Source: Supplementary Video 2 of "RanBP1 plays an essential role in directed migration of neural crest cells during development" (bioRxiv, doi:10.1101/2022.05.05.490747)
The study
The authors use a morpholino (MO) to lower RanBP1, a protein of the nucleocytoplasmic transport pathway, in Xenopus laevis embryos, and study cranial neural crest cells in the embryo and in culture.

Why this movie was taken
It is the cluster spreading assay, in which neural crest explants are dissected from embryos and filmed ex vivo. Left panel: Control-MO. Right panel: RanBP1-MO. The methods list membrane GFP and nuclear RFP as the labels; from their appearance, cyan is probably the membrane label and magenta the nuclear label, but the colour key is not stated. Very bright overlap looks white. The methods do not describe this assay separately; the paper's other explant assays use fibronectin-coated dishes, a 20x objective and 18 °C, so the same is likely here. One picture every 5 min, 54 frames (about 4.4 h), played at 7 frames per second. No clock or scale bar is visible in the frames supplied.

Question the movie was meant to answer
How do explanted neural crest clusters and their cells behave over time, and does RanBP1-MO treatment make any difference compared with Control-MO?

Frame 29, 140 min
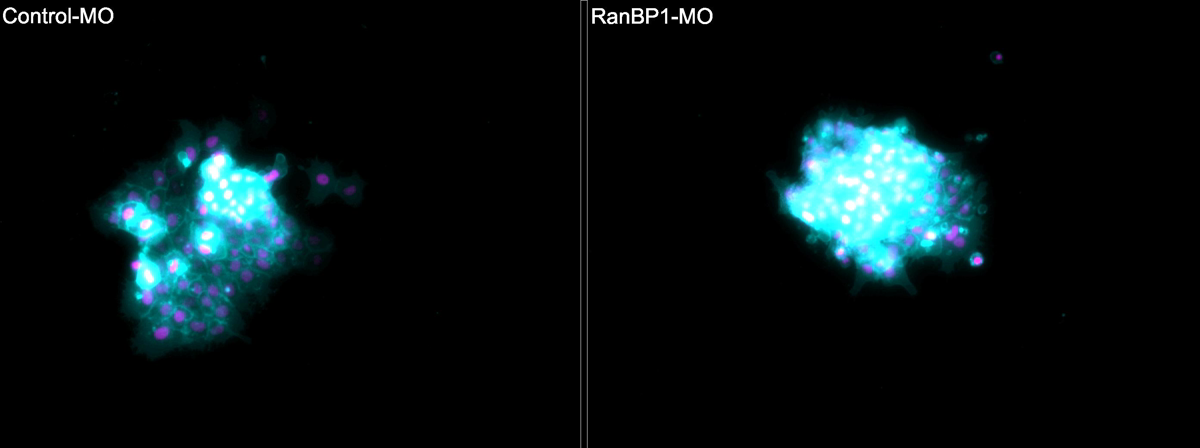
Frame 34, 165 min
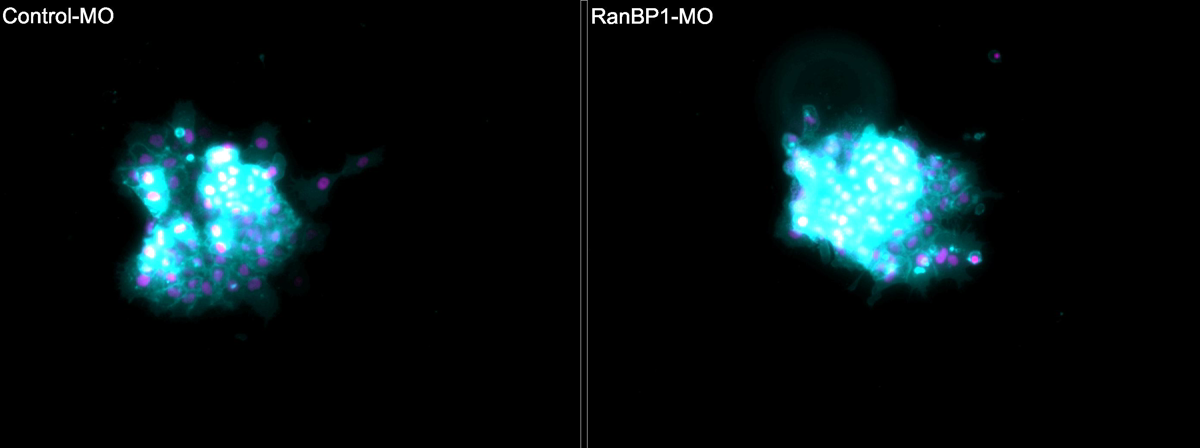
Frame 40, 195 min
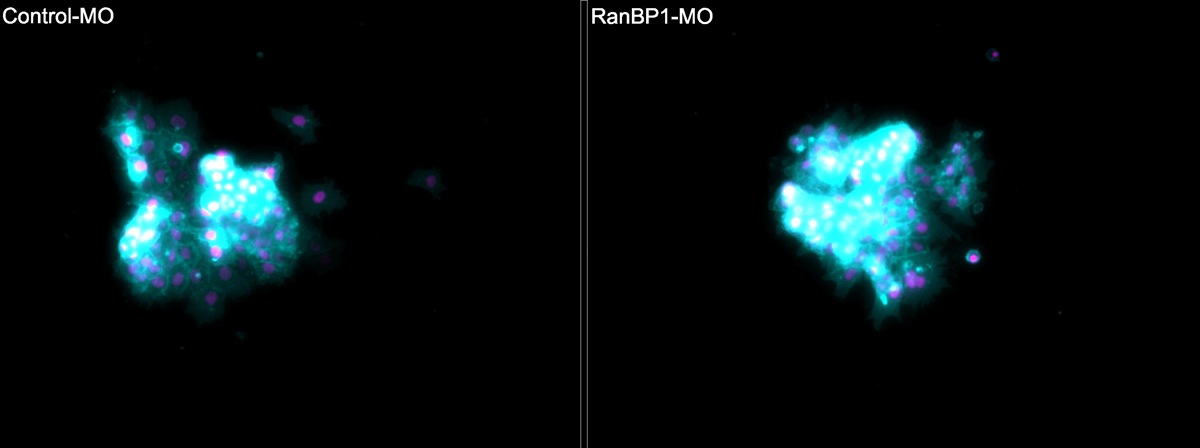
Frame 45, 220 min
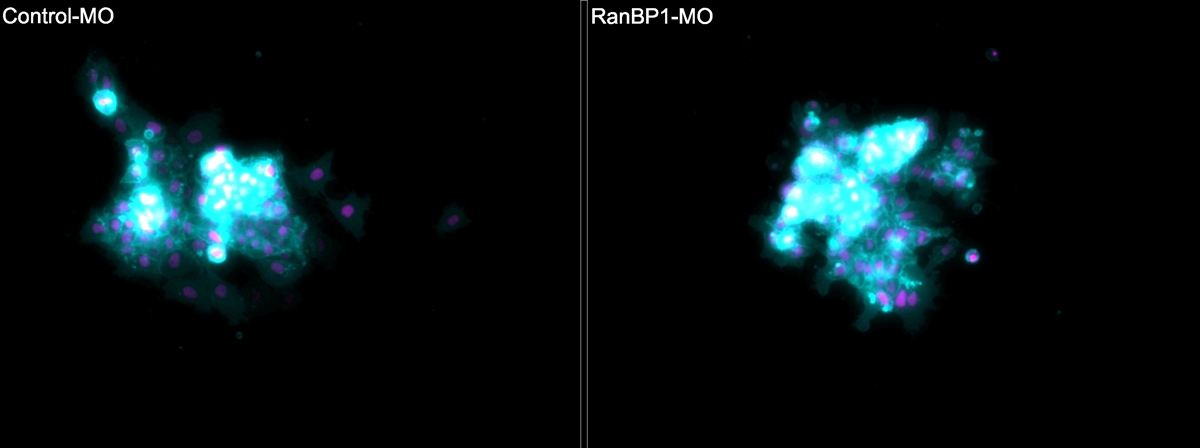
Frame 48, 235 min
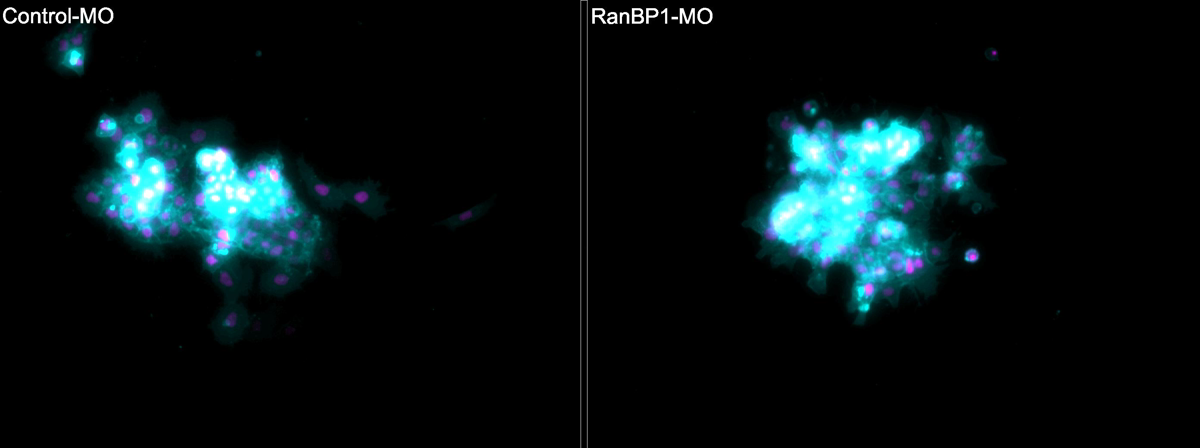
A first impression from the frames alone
A migrating crest cell appears to pick up a membrane fragment that had stayed on the substrate. Seen: as the far lobe retracts, a faint membrane-labelled ring remains on bare substrate from about 150 min and stays almost fixed until 225 min. A dim cell then crawls onto that spot. At 230-240 min a compact membrane-bright spot lies next to its nucleus and shifts with the cell; it is hard to find by 245 min. Established: retracting cells can leave membrane fragments on the matrix, and neural crest cells can phagocytose debris in other species. Inference: the cell may capture and perhaps internalise a neighbour's remnant, which would let leaders clear or sample material left by earlier cells. The notes mention a patch left by retraction but not its later fate.

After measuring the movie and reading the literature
Crest cells pick up scraps left on dish
In two films of cultured frog neural crest, three nucleus-free scraps lying on the dish were met by later crest cells and moved with them; one was carried to beside the nucleus and vanished from view within five minutes, but whether any was truly swallowed is not shown.

What these films cannot show comes first. They are widefield with one membrane colour and 5-min steps, so whether a fragment ends inside a cell or on top of it is untested, and in the main event the donor cell could not be identified.

What is seen is clear. At 135-145 min a lamella at the lower edge of the control sheet thins to a strand as the lobe pulls back; at 150 min a nucleus-free patch lies alone on the dish. For 70 min it moves about 2.5 pixels while rounding from a scrap into a ring. That suggests a sealed, cytoplast-like piece; this is inference. A dim cell touches it at 225 min. Over the next three pictures the bright spot goes from the cell's front to beside its nucleus, against the cell's own advance. The captor had no such spot before, nothing remains at the old site, and specks on the dish hold still. The spot's signal rises about 50% on contact, so it can be followed but is not strictly conserved. At 245 min it is gone (cell maximum 83 to 32). No shed object appears, but dark pixels are clipped, so a blurred one could escape.

In the single-cell movie two rings stand in the wake of the first control cell, one where its rear lamella was. A second cell meets both; they merge into one bright ring at its margin and shift with it until the film ends. Here donor and collector are different cells for at least one ring, but neither ring travels to the nucleus. Across control panels, 3 of 3 scraps met by a cell moved with it, by two collecting cells, and 1 of 3 was carried inward. Other control scraps were never met. One RanBP1-MO ring was touched for about 100 min and stayed put; a single ring says nothing reliable about the morpholino.

So the first reader's observation is confirmed. Capture with transport is well supported in one cell; uptake (about 50%) is only modestly favoured over surface carriage (about 38%); clearing or sampling as a purpose is untested.

The source paper does not report it, nor do its two explant figures. The kind of event is known: chick cranial crest cells have been filmed taking up a nearby migrasome, and migrasomes may be engulfed or merely stick to other cells. What remains new is the frog, the lamellar origin, the larger size and the path to the nucleus. Two-colour mosaic explants with z-stacks every 30 s and a pH-sensitive label would decide it.

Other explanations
1. Surface carriage: the fragment sticks on top, rides rearward flow, then falls off or leaves focus at 245 min. Explains transport, sudden loss and the S3 margin position. Not excluded: the search for a shed object is blind to dim blurred light. About 38%. 2. Left under the cell or pushed ahead: against, the spot moves about 13 px left and 12 px up while the cell advances downward, and nothing remains at the original site. About 3%. 3. Own Golgi or vesicle: against, no such spot in the captor at frames 43-47 and the spot can be followed from the ring; but a neighbouring cell has an endogenous perinuclear dot (a check image) and frames are 5 min apart. About 5%. 4. Remainder, about 4%: handover to a neighbour as the cell separates at 240-245 min, or fusion with the cell membrane. Both could also explain the loss after capture; the spot is about 9% of the cell total (1,944 of 21,788), and no clean pre-contact cell total exists, so fusion could not be tested. 5. Drift, repeated frames, focus jump: specks and neighbours stay steady. Rejected.

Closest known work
PMC9270958 (opened; passages, not its figure) is nearest: chick cranial neural crest cultures leave 0.3-2 micrometre vesicles on retraction fibres, and its Fig. 2D and Movie 4 show crest cells taking up a nearby migrasome. Same: cell type, culture, deposit, then uptake by a nearby crest cell. Left as new: frog; a lamella-derived scrap of about 8 micrometres (estimated from nuclear size and the Fig. 6 bar); about 75 min on the dish; the path to the nucleus in one case. PMC11473597 (opened): migrasomes are 0.5-3 micrometres and may be engulfed or merely stick to other cells, which is our main rival. Recalled only, not found here: zebrafish neural crest eating dead cells (2019). No match on titles and openings among Xenopus hits, which were not opened.

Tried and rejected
A RanBP1-MO capture defect: one ring only, with other fates unresolved. 'Routine' recycling: dropped, three met scraps and two collecting cells. Strict conservation of signal: rejected, S2 signal rises about 50% on contact; the S3 sum (56,000-64,000 against about 60,000) is supportive only because cell membrane overlaps the ring. Different donor in S2: the captor's backward track merges with another cell's by frame 31 and both donor seeds collapse to one track. Degradation from the signal loss: single interval, no z. Shed-object search by diffuse light: no rise, but insensitive because of black clipping. S3 ring A jumps about 95 px between frames 24 and 25 before visible contact, so it was loose or tethered; that motion is not counted as capture. Link between capture and the cell's separation from neighbours: one coincidence.

